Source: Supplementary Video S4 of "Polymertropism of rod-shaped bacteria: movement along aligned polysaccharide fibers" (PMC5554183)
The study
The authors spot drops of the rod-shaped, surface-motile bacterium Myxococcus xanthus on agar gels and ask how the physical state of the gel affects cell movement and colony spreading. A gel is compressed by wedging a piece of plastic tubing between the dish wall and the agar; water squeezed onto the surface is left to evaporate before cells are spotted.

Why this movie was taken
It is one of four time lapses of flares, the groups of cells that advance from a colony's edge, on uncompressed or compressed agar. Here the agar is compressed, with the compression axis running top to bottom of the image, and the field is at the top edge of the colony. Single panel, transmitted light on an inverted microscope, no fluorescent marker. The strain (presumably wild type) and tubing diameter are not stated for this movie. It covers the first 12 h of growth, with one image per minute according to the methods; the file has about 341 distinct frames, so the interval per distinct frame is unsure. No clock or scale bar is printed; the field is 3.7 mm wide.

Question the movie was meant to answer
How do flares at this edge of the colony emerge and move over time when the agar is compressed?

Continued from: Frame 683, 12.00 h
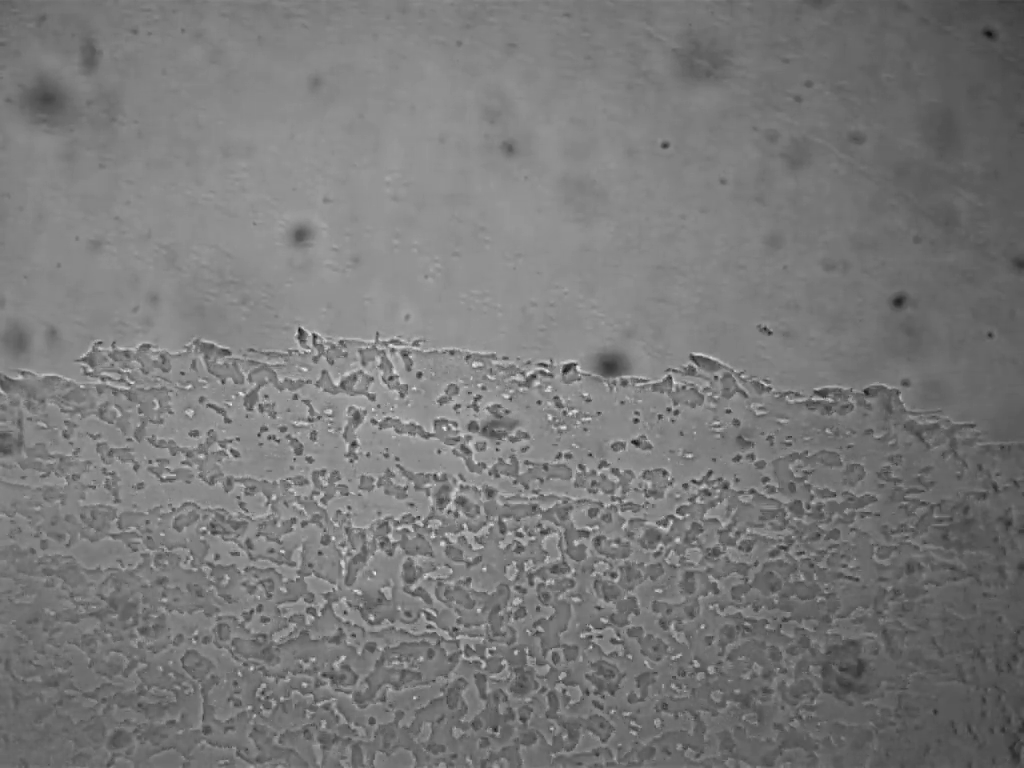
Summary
*Myxococcus xanthus* rods move over the gel, hold together (from other work, through pili, adhesion and slime trails) and, on stressed agar, tend to align across the compression axis. Here cells first gathered: ribbons on the margin drew into knots by 0.88 h, and temporary mounds slumped by 1.94 h while knots on both shoulders slid along the edge toward the colony's top at 1-2 µm per minute. Between 2.3 and 3.1 h, knots came apart and narrow streams left both shoulders sideways, while strands deep inside reached their strongest sideways order. By about 6 h the streams had thickened into cohesive, pointed flares moving at 2-4 µm per minute. Cells repeatedly escaped outward, turned sideways and slid over earlier layers, so the edge became stepped and then flatter. By 12 h the top had risen roughly 450 µm, averaging about 0.6 µm per minute, and the flanks more. Inside, sideways strands gave way to small clumps by 4.5 h and, mainly between 7.5 and 9 h, to broad, branching patches, probably through merging with some growth. All times and speeds depend on an uncertain frame interval.

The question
Largely answered. At this edge, flares emerge as short outward escapes or as fine sideways streams, then mostly travel along the gel's favoured axis, away from the colony on both flanks. The first streams appear between 2.32 and 3.13 h and are plain at 3.34 h; staggered pointed flares show at 7.25 h, and the layered, flattened edge at 12.00 h. Outward progress is several times slower than sideways sliding. Guidance is a bias: the far-right flare stood outward at 7.25 h and lay flat by 7.50 h, and one late flare pointed back toward the colony's top. In the companion movie of the same edge on uncompressed agar, blunt flares point outward by about 2 h, and the top advances about 760 µm in 12 h. At the long-axis end of a compressed colony, flares run parallel outward and the edge advances about 1.4 mm. The anisotropy therefore goes with compression, but with one colony each and no visible rods or polymers these movies cannot show the mechanism.

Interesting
1. Margin knots slid as units by 1.94 h, from both shoulders toward the top, before spreading began. Cells may coordinate within a knot while it follows the edge, or a shrinking liquid film may draw it. The movement is clear; its mechanism is not. Tracking sparse fluorescent cells in wild type and in mutants lacking pili or A-motility, on which elasticotaxis depends (PMC4183962), would test it.

2. Flares held their direction for over an hour (to 8.94 h), though rods usually reverse every several minutes; some stalled, blunted and resumed (9.5-10.5 h). Followers on shared slime may replace cells that turn back. Persistence is fairly sure, replacement a guess. Single-cell tracking inside flares, with hypo- and hyper-reversing *frz* mutants, would test it.

3. Cells deep inside lost their sideways order: the orientation index rose from 0.14 to 0.27 by 3 h and fell to about 0.04 as branched patches formed. The long-axis end of a compressed colony also loses its order, and the uncompressed one never shows it. Contacts or thick slime may mask the gel's cue. The loss is fairly sure, its cause a guess. Varying cell density and slime or matrix production, with local orientation measured, would test it.

